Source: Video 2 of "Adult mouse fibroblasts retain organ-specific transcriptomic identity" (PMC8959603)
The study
The authors compare fibroblasts from different adult mouse organs (tail, skin, lung, liver, heart, kidney, gonad) and ask whether the organ of origin matters for their gene expression and for how they behave with other cells.

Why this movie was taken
It is one of a pair, one with kidney and one with heart fibroblasts. Fibroblasts from adult Col1a1-GFP mice were plated in 2D with neonatal mouse ventricular cardiomyocytes (stated ratio 4:1). After 24 h the medium was changed and live videos were recorded. The caption says this one has kidney fibroblasts, but the main text cites the two videos the other way round, so the fibroblast source is not certain. The view is a single transmitted-light panel with a purplish tint; no fluorescence is seen, so the two cell types are not marked by colour. ×20 magnification; no scale bar, clock or frame interval is given. About half of the 681 frames are repeats.

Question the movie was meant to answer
Is there any contractile movement in this coculture, and if so where, how often, and is it coordinated between cells?

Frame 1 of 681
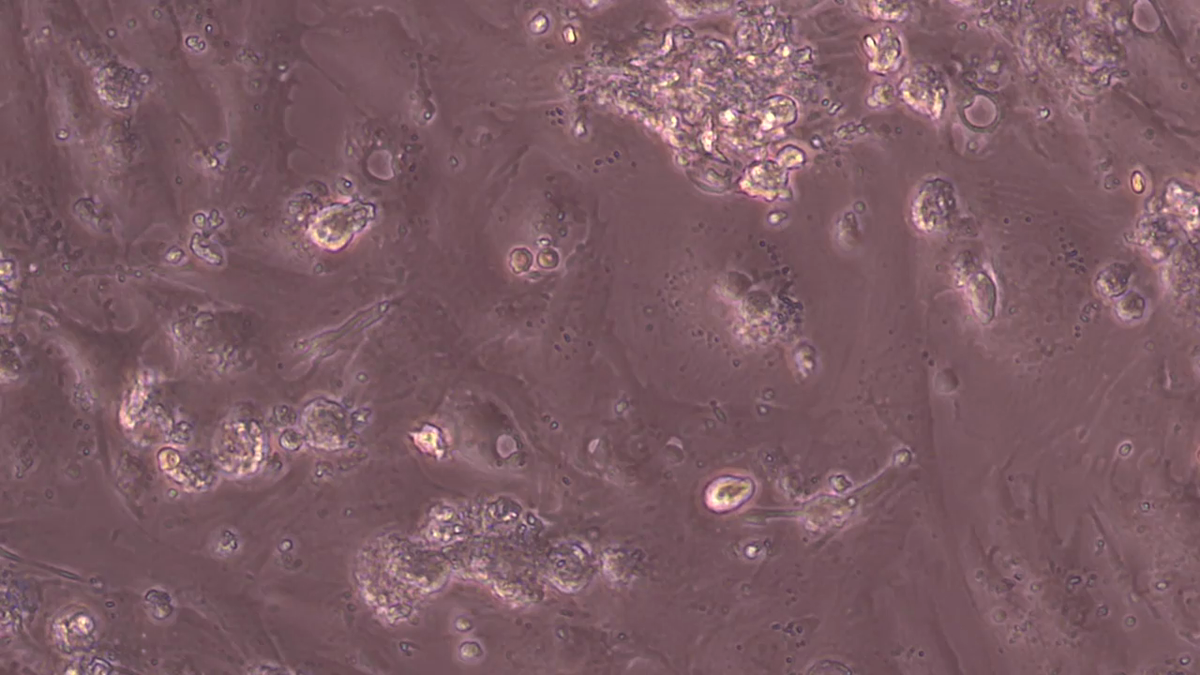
This coculture pairs two kinds of cell: neonatal ventricular cardiomyocytes, which can generate force, and adult fibroblasts, which adhere, spread and lay down matrix. Neonatal cardiomyocytes typically depolarise spontaneously in culture. Each action potential lets calcium in, the sarcoplasmic reticulum releases more, and the sarcomeres shorten briefly. Where connexin gap junctions join cells, the excitation passes on and neighbours beat together. Fibroblasts do not twitch, but in other cocultures they can load cardiomyocytes electrically, bridge them or separate them, and stretch passively when pulled. The organ a fibroblast came from might therefore change where beating occurs and how well it is synchronised.

About a day or more after plating, the cells have attached and formed a nearly continuous layer. Thin, widely spread cells, probably mostly fibroblasts, fill the ground between thick, refractile clumps. One very flat cell below the large upper aggregate has granules gathered around two rounded bodies, possibly nuclei. The clumps could be cardiomyocytes that stuck together, but dying cells and debris also round up and look bright, and without a label shape cannot settle identity. The clumps are scattered islands, so synchrony between them would need coupling through the intervening cells. A still image cannot show whether anything is beating.

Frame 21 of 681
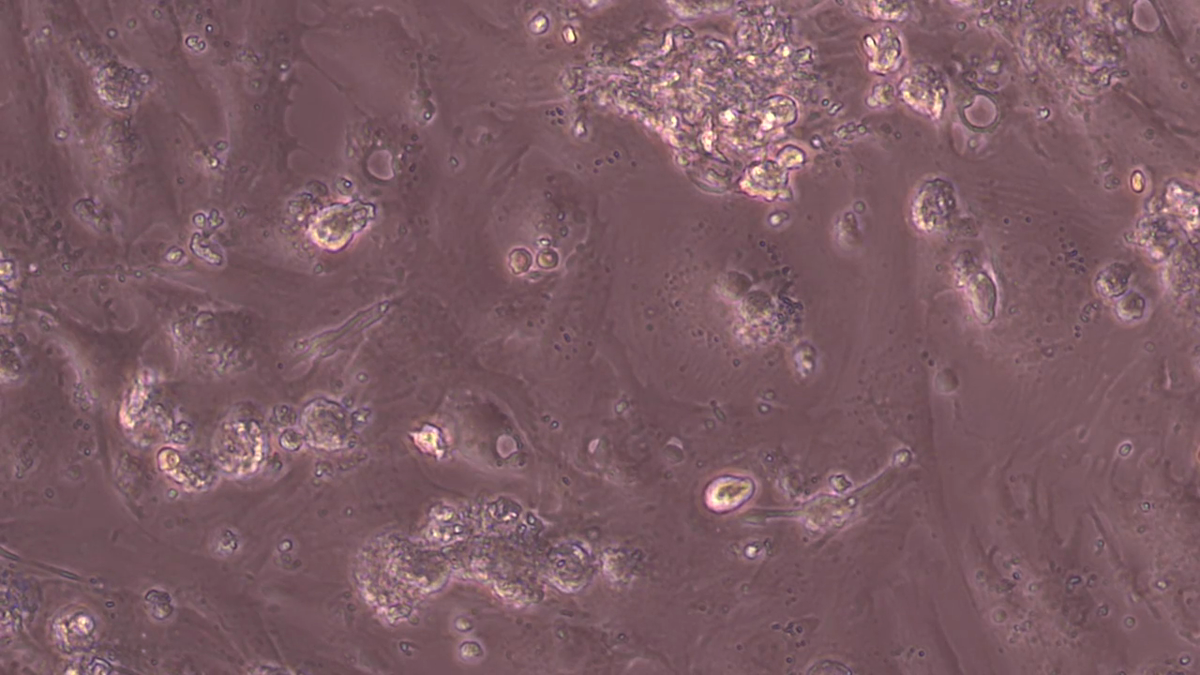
The coculture is almost mechanically still. The large upper aggregate, the lower clumps and the spread cells between them keep their outlines and spacing, and the broad flat cell below the upper aggregate keeps its granules clustered beside the two rounded bodies. The one departure is slight: near frame 7 the elongated cell to the right of that flat cell shifts a little toward its lower end and returns, too small an excursion to call a beat from one occurrence.

A twitch in a well-attached cardiomyocyte should pull its granules inward, drag adherent neighbours and then release them, and the clumps show no such cycle. In the paired recording, cells over most of the field swing together about every 15 frames, so if the two films were sampled alike, vigorous beating at that pace would already have shown here. Any cardiomyocytes in the clumps may be resting, electrically quiet, or shortening too little to see against their attachments. Stillness does not reveal which clumps are cardiomyocytes, nor whether the fibroblasts suppress beating.

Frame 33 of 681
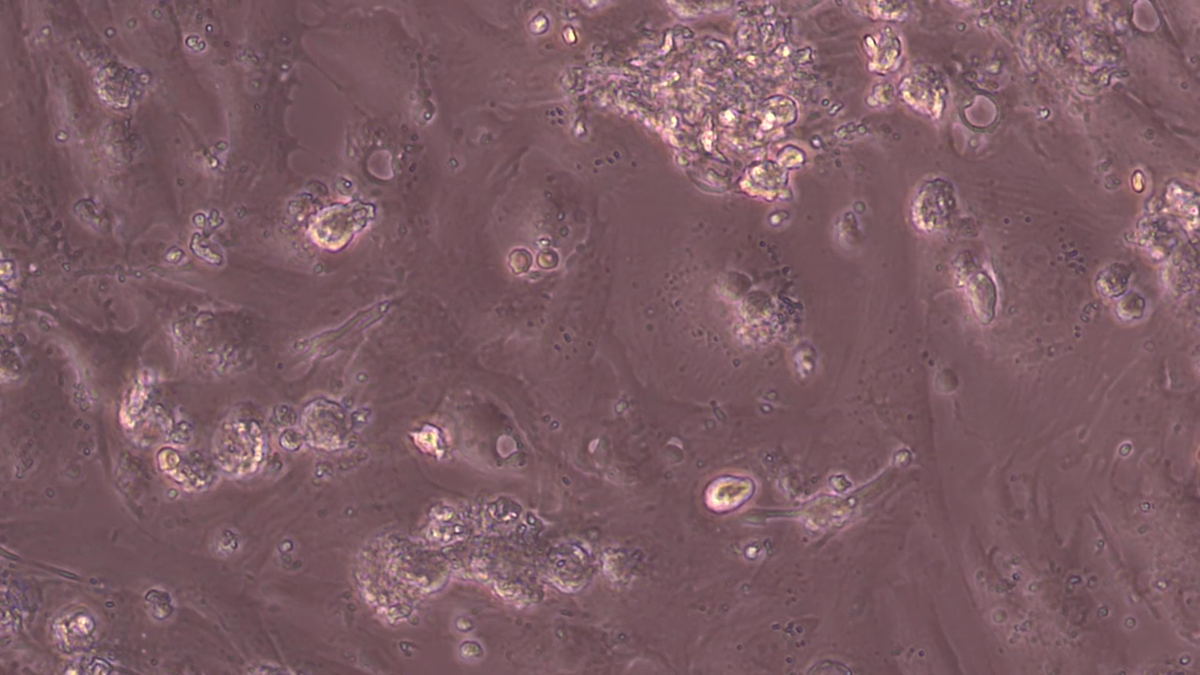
The coculture stays close to mechanically quiet, and no clump goes through a shortening and relaxation. The broad flat cell below the upper aggregate keeps its granules gathered against the two rounded bodies, and the rounded cell and the edge of the aggregate hold their shape and spacing. The elongated cell beside the flat cell again gives one slight, brief shift toward its lower end, near frame 23, and returns.

Two such shifts in the same cell and direction hint at a weak pull acting on it, but they are barely above the background flicker. The spread cells are not being visibly tugged, so no strong twitch is reaching them from the clumps. Any cardiomyocytes in the clumps are probably between spontaneous action potentials or not firing, though a weak contraction held nearly isometric by firm attachments would look the same. Nothing here yet reports coupling or fibroblast influence.

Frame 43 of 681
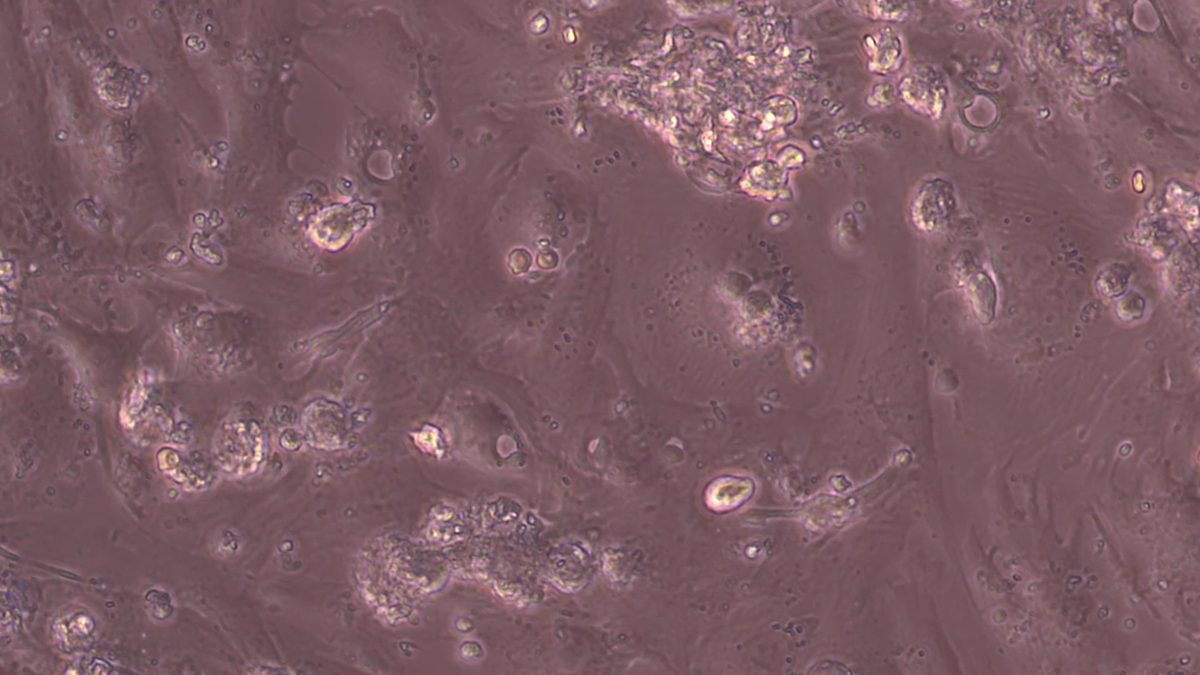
The elongated cell below the rounded cell gives a brief twitch-like jerk near frame 41: its body and the granules at its upper end shift together toward its lower end and return within a few frames. The shift is tiny, about half a percent of the cell's length, but it is clearer than the two earlier ones and in the same direction. A loosely held body jostled by the medium should wander both ways, so a quick one-way jerk with a return fits a weak contraction better, and makes this cell a candidate cardiomyocyte.

The jerk stays local. The rounded cell, the granules in the surrounding spread cytoplasm, the large aggregate and the lower clumps do not move with it. The granules are useful as passive strain markers, and their stillness argues against the pull passing through shared adhesions. It does not exclude electrical activity with little shortening elsewhere.

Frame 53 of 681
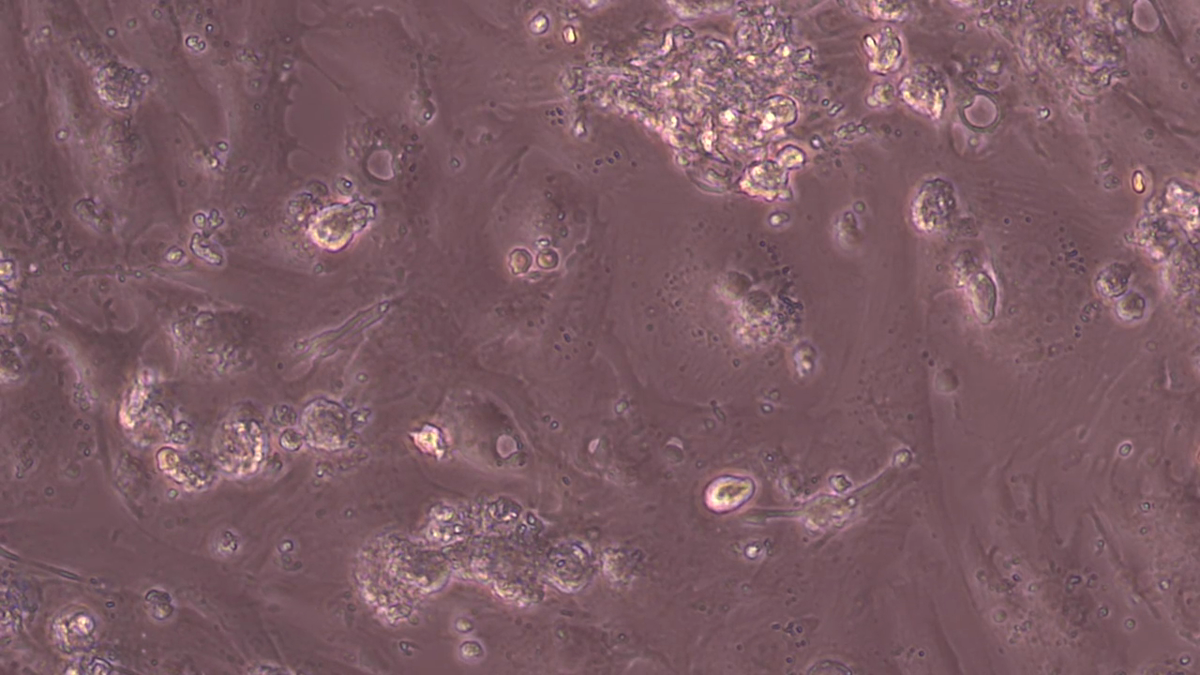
The coculture is mechanically still again, with no shortening and relaxation in any cell. The elongated cell that jerked near frame 41 stays in place over these frames, as do the rounded cell above it and the paired round cells across the spread cytoplasm. The curved row of granules between them does not bend or shift, so this flat cell is neither contracting visibly nor being pulled by its neighbours.

The earlier jerk has therefore not begun a regular rhythm: ten frames pass without another. Together with the silence of the clumps, that points to sporadic, uncoupled activity at most. Any cardiomyocytes in the clumps are probably between action potentials or quiescent, although contractions too weak to deform the cells remain possible. The interval is too short to assess a rate or any effect of the fibroblasts.

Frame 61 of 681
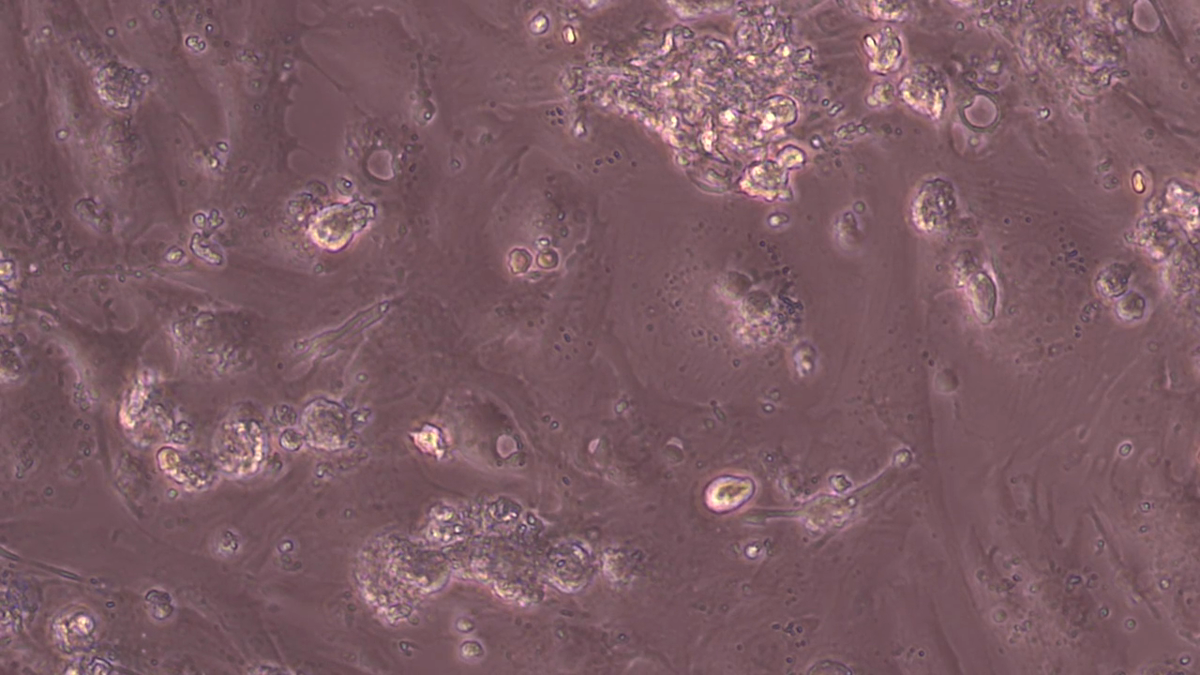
The coculture remains mechanically quiet, with no cell shortening and relaxing over this interval. The elongated cell gives no further jerk, and the rounded cell above it and the paired round cells across the spread cytoplasm keep their outlines and spacing. The granules between them show no shared shift and return beyond the flicker between neighbouring frames. The large aggregate and the lower clumps do not tighten either, so neither a local twitch nor a coordinated beat is visible.

If the elongated cell is a weakly firing cardiomyocyte, it is in a pause. Any cardiomyocytes in the clumps are probably resting or not firing, though a weak beat could be held nearly isometric by firm attachments. With the elapsed time unknown, the stillness says nothing firm about coupling or the influence of the fibroblasts.

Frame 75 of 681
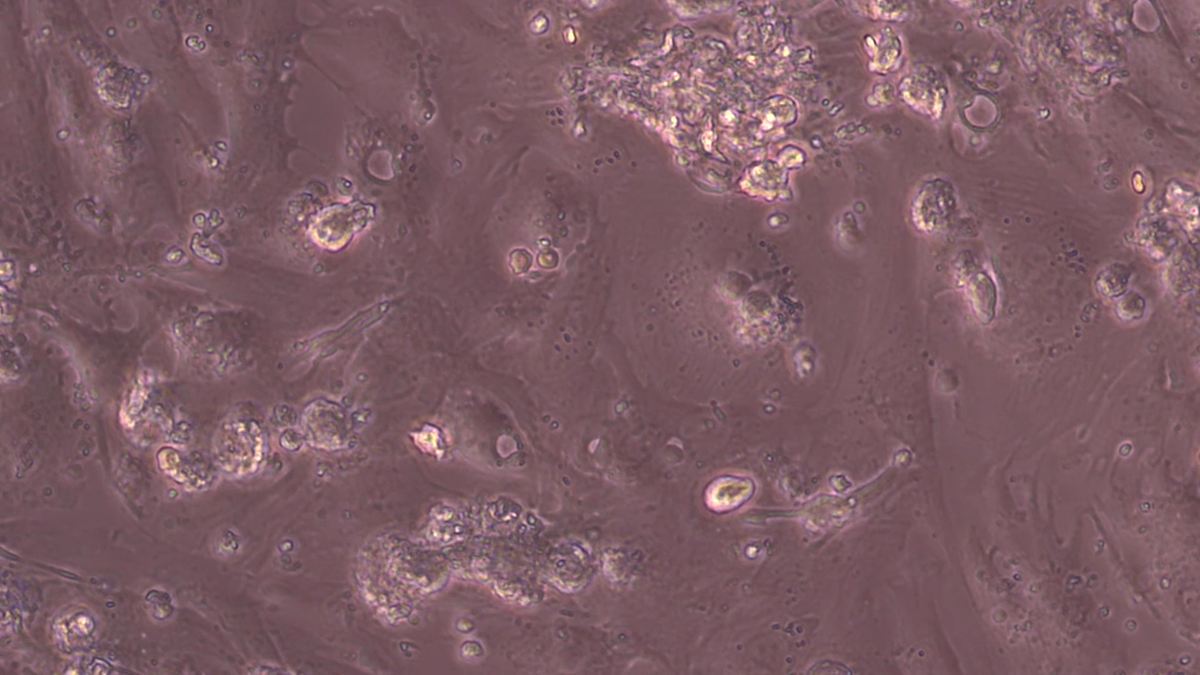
The coculture stays mechanically quiet, with no cell shortening and relaxing in this interval. The rounded cell, the elongated cell below it and the paired round cells keep their shapes and spacing. The granules in the spread cytoplasm between them show no shared shift and return beyond the flicker between neighbouring frames. The large aggregate and the lower clumps also hold their outlines, so neither a local twitch nor a beat shared between islands is visible.

The spread cells do not retract or advance either, which suggests that their adhesions and resting tension are steady over this short time. The elongated cell has now gone more than thirty frames without a clear jerk, so whatever moved it near frame 41 is not a steady beat. Any cardiomyocytes elsewhere are probably quiescent, though very weak shortening remains possible, and nothing here shows whether the fibroblasts affect beating.

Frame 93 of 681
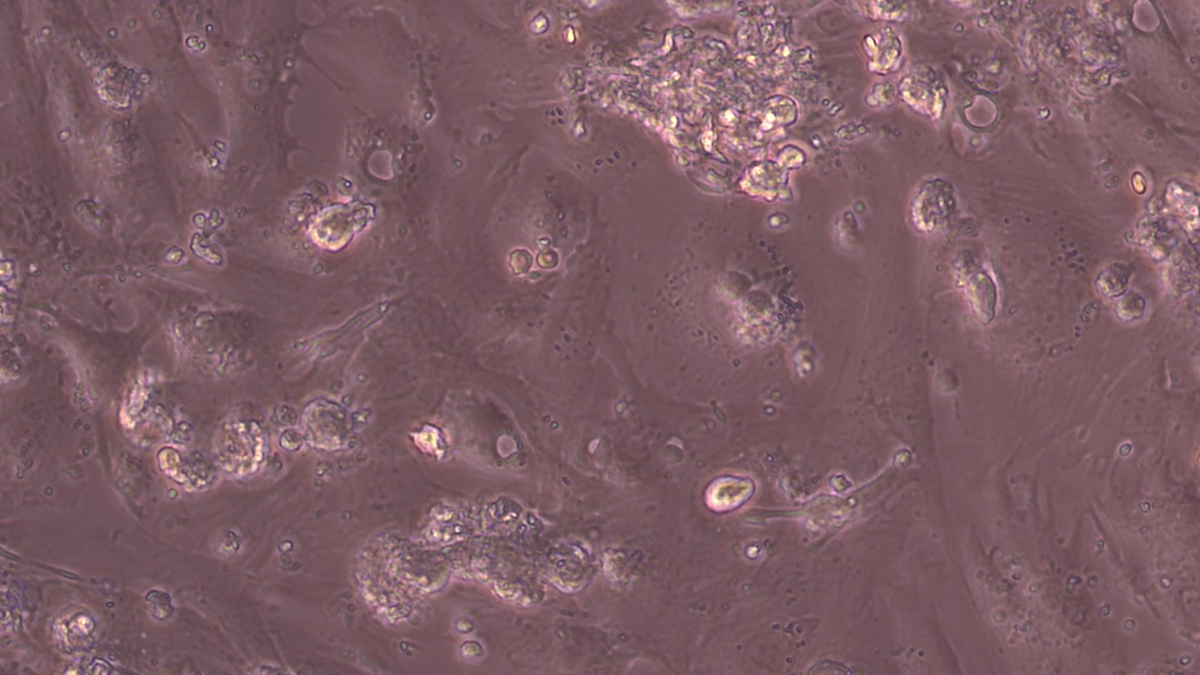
The elongated cell jerks again near frame 79, shifting quickly toward its lower end and settling back within a few frames, as it did near frame 41. The repeat, after a gap of nearly forty frames, supports a sporadic weak contraction in this cell rather than a chance jostle. The rounded cell above it does not move with it.

The broad, thin sheet to the lower right shows no such event: the long boundary between flat cells, the fine lines within them and the granules below keep their positions. Beside that boundary, a slender cell holds its thin process out straight to its small rounded tip. A lightly attached process should bend or slacken if either end were tugged, so its steadiness suggests that no appreciable pulse of tension reaches it. The spread cells, probably mostly fibroblasts, may still carry steady actomyosin tension, because a constant load produces no movement. The clumps stay quiet.

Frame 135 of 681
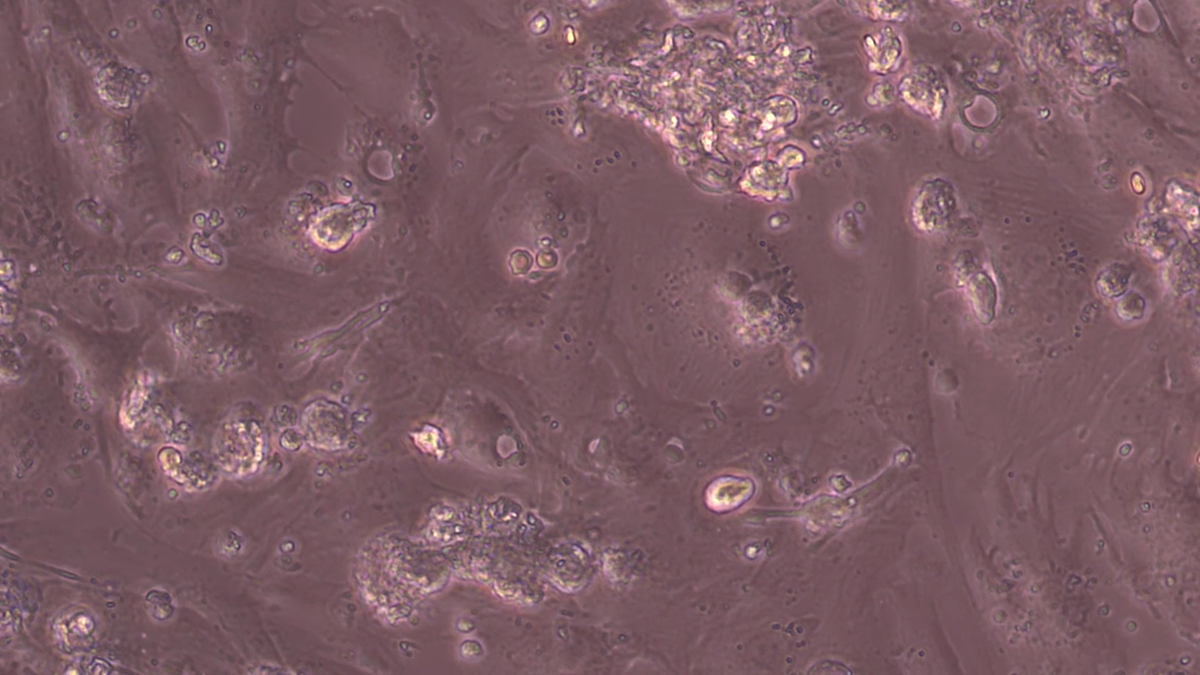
The elongated cell makes one further, smaller and slower shift toward its lower end near frame 113, while every clump stays mechanically quiet. In the broad sheet to the lower right, the long cell boundary, the fine lines and the granule cluster show only slight differences, too small to count as a local twitch. The slender cell beside the sheet keeps its process straight and its tip in place, and the paired round cells hold their spacing, so no strong pull passes from the elongated cell to its neighbours.

A single weak event in more than forty frames is much sparser than the beat of the paired recording, if both were sampled alike. The spread cells neither retract nor advance, consistent with steady adhesion and resting tension. Any cardiomyocytes in the clumps are probably quiescent, though a twitch held in check by adhesions would be missed. Coupling and fibroblast influence remain open.

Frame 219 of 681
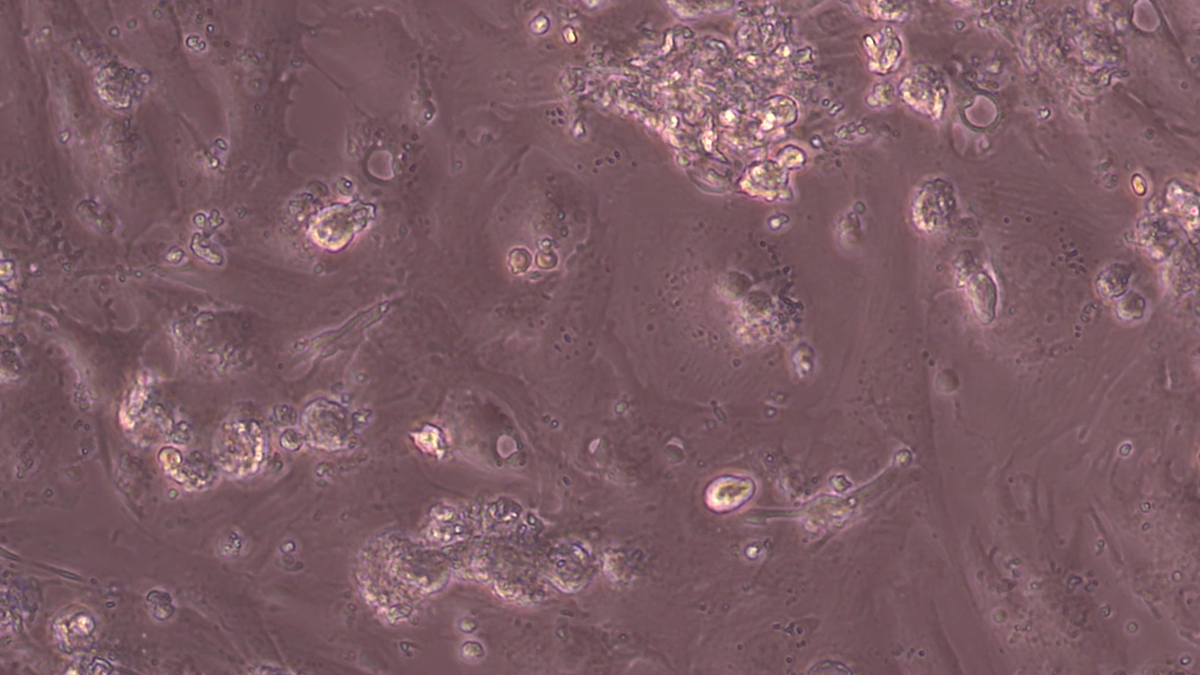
The elongated cell gives two brief jerks in this stretch, near frames 179 and 197, each toward its lower end with a quick return. The long pause before them and the short gap between them show an irregular rhythm, as from a poorly driven or intermittently firing cell. The rounded cell above it, the paired round cells and the dark granules in the flat cell between them do not follow, so the jerk is not passed on.

A second, fainter movement appears at the edge of the field. There, a pale round body and the slender cell lying against it sway by a tiny amount about every 16 frames, which fits a gentle tug from a beating cell beyond the view, although vibration cannot be excluded. The large aggregate and the lower clumps keep their outlines. Frequent, strong beating across the layer is now unlikely, but the cause of the general quiet, including any fibroblast effect, cannot be judged here.

